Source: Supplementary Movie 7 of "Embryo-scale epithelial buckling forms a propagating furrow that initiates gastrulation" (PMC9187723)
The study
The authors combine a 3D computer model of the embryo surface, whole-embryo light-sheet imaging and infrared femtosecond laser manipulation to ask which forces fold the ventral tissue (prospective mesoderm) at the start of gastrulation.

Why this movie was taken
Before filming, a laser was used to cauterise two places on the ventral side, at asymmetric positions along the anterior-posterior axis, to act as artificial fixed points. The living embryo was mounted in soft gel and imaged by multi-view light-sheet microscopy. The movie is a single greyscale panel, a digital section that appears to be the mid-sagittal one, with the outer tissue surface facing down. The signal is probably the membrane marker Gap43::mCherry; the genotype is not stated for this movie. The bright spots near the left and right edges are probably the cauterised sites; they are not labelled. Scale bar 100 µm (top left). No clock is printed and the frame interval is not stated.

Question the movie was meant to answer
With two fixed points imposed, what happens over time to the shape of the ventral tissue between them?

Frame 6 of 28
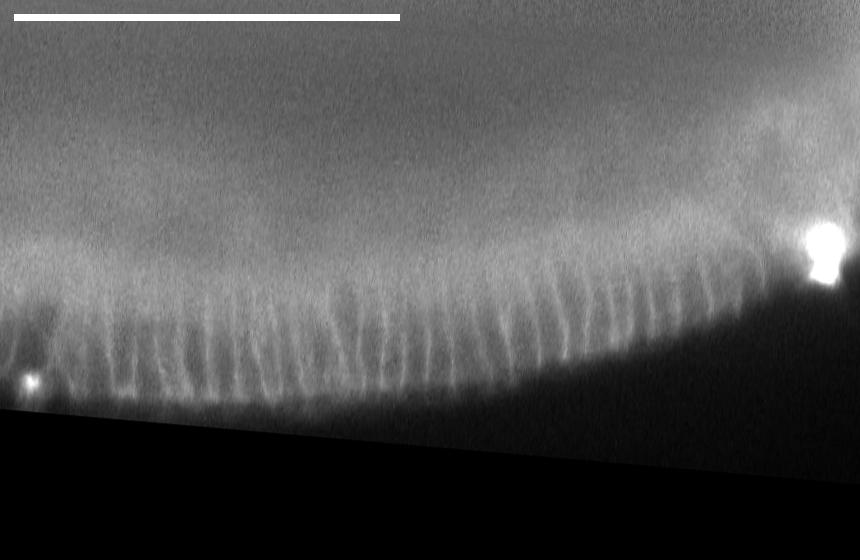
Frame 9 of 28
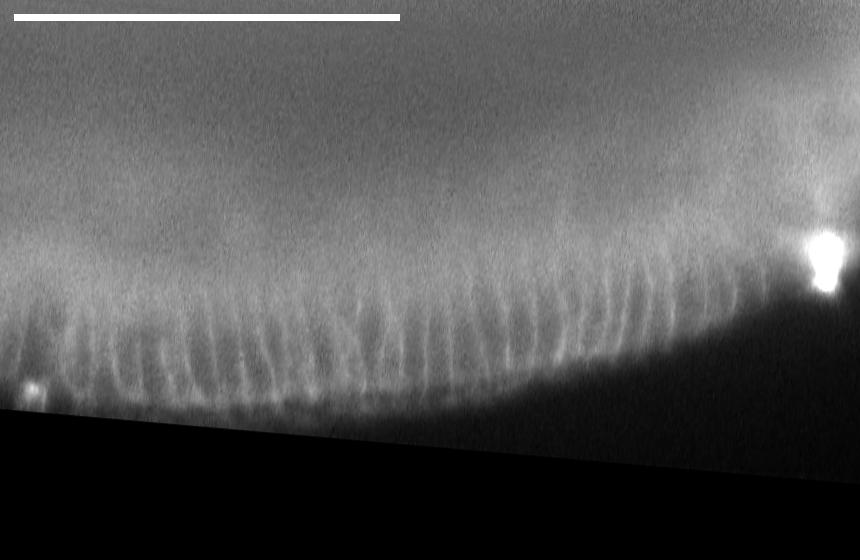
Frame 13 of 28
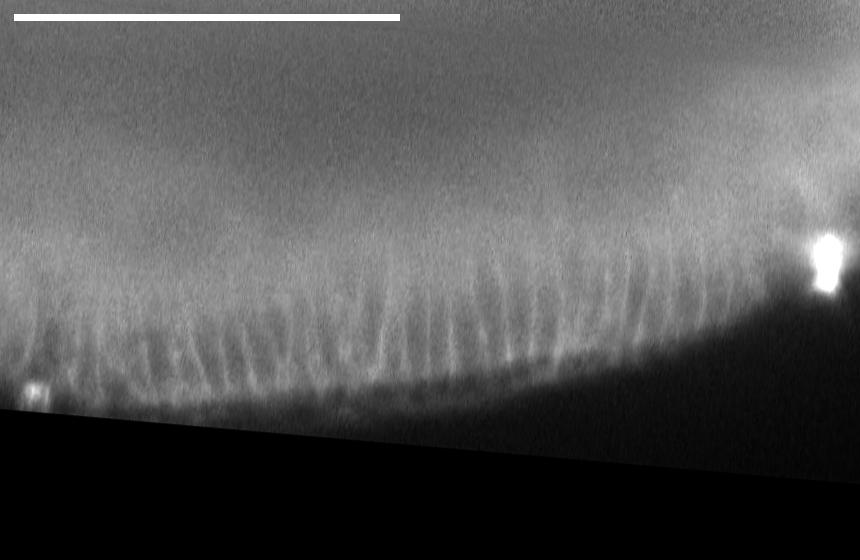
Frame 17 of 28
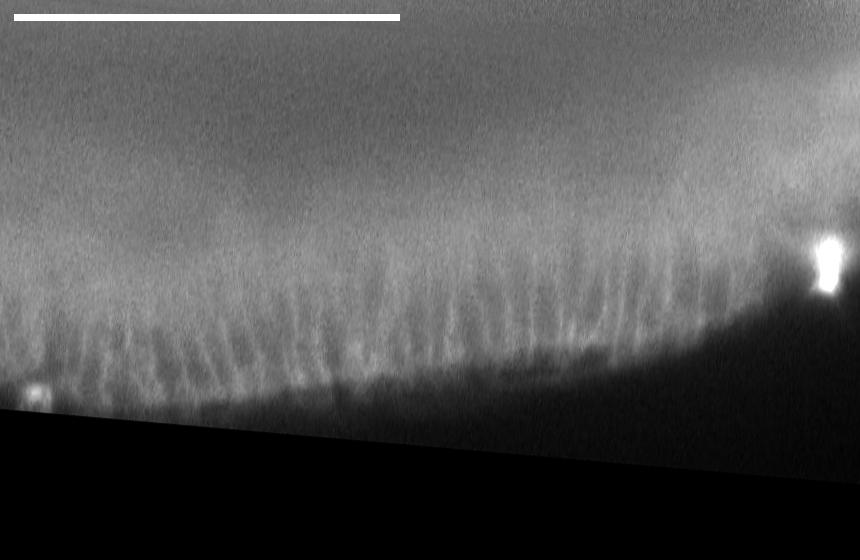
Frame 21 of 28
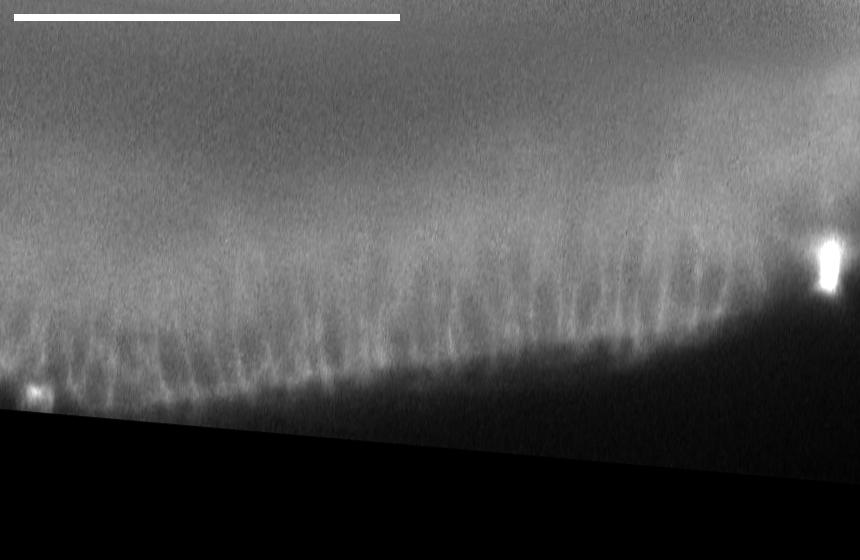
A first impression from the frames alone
The sheet shortens lengthwise although its ends are held, with the still point slightly left of centre. Seen: cells in the left half slide toward mid-span by more than those in the right half, while mid-span membranes only sink and both spots stay still after about frame 8. Known: an untreated embryo also shows lengthwise convergence on mid-embryo. Inference: a fully clamped uniform sheet could not shorten centrally unless tissue beside the anchors stretches or passes them. The still point, nearer the left anchor than the right, may be set by the embryo's own contractility pattern and not by the anchors. Straightening the bow accounts for far less shortening than is seen.

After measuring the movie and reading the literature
Cell bodies slide past the left laser mark
In one fly embryo whose folding belly tissue was burned at two places to hold its ends, the one cell border that could be followed across the left burn slid about 9 micrometres past it, at cell-body depth, and the tissue's apparent still point drifted instead of staying put.

Two tests that matter most are missing or negative. The cell surfaces directly under the left mark are hidden by glare, so slip of the apices was not tested. The test for cell shortening came out against it. All of this is one section of one embryo.

At the start of gastrulation the fly's ventral cells constrict and midline tissue is pulled toward mid-embryo. The authors burned two places on the midline to act as fixed ends and showed that the tissue between them straightens along the line joining them. The first reader saw the tissue also shorten lengthwise around a still point left of centre.

The movement is real. After unrolling the section along its surface, tissue near the left mark moves about 14 um right by the last frame and tissue near the right mark about 3 um left. Round-trip, imposed-flow and static controls passed. Loss of the bow is too small to explain it.

Two parts change. The still point is not still: early it lies at 0.41 of the span, then at about 0.7 and 0.9, and by the end nearly the whole strip moves right. And where landmarks approach each other by about a tenth, membrane spacing rises instead of falling, although the test detects an imposed 5% shrinkage. Some cells probably leave the section.

The useful result is at the left mark. One membrane that begins left of the bright spot ends right of it. It moves 10.4 um in two depth bands while the spot moves 1.6 um, so it passes by about 9 um. One membrane beyond the wound moves 12.7 um in one band; in the other its automatic path jumped and is unusable. So cell bodies pass this mark. Held apices with leaning cells remain possible, and the gap beside the spot does widen. The right mark was not tested for crossing, and tissue beside it also moves off by 3-5 um.

One untreated embryo converges from both sides by similar amounts, as the paper plots. Normal convergence with less motion on the right would fit, but the cause is inferred. Late rightward drift could come from the posterior gut, untested.

The paper calls the marks fixed points and reports no slip in text, Fig. 5f or peer review. Rauzi 2015 already reports that such marks can resist and then detach. What is left as new is one case at a ventral midline mark, in lengthwise motion. It is a caution for the 'fixed' assumption and does not refute the paper.

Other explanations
1. Cells leave the section, so shortening is overstated: about 50% as an added contribution. For: spacing does not fall where landmarks close. Against: coherent flow at several depths. It affects shortening more than the sliding.
2. Apices held at the left mark, with local stretch or tilt beside it: about 30%. For: the gap from spot to first tracked point widens from about 21 to 34 um (estimated); a dark notch opens right of the spot. Against: a deeper membrane crosses the spot. Needed test, apical tracking under the spot, cannot be run on this glare-saturated section.
3. Late posterior pull by the endoderm / onset of axis extension: about 55% for f20-28 only. For: nearly the whole strip moves right late; right is posterior by the paper's convention; such a pull is published. Against: frame times unknown, source not imaged.
4. Still point fixed by intrinsic contractility: about 25%, early phase only. For: the early zero lies near the wild-type point if this is the Fig. 5f embryo. Against: later drift. Needed test, moving the anchors, is unavailable.
5. Whole-embryo drift: under 5%. Spots stay put and right-side tissue moves the other way until about f20.
6. Bow straightening: excluded as main cause.

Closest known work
Nearest: PMC4846315 (Rauzi 2015, opened in passages). Same cauterisation method; obstacles may stay tight or may resist and then detach depending on focus, with a kymograph of detachment. What is left as new: one ventral midline mark, lengthwise motion, in the experiment whose conclusion treats the mark as fixed.
PMC9187723 (source, opened): same experiment, with normal lengthwise convergence plotted for wild type; motion in the cauterised embryo is not measured.
PMC4636290 (opened in passages): posterior endoderm invagination pulls the germband lengthwise; a candidate for the late rightward drift. No midline burns in the passages read.
PMC9081377 and PMC7717907: search abstracts only, not opened.

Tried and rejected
Bow straightening: too small. Single fixed still point: it drifts. Membrane counts: too noisy, replaced by autocorrelation with a shrinkage control, which went against cell shortening. Fixed-x flow near the spot is not cell tracking, so path following was added. Of 15 automatic paths there, those that jumped between membranes were discarded: starts near x=110 in all bands, x=53 in the 350-370 band, and most of the 300-330 band. Frame 1 differs sharply and was left out. Movie 6 viewed, not tracked. Not run: crossing test at the right mark (window ends beside it and the spot is saturated). Searches 28, 29, 30, 34, 35 found no report of lengthwise slip past ventral midline burns.

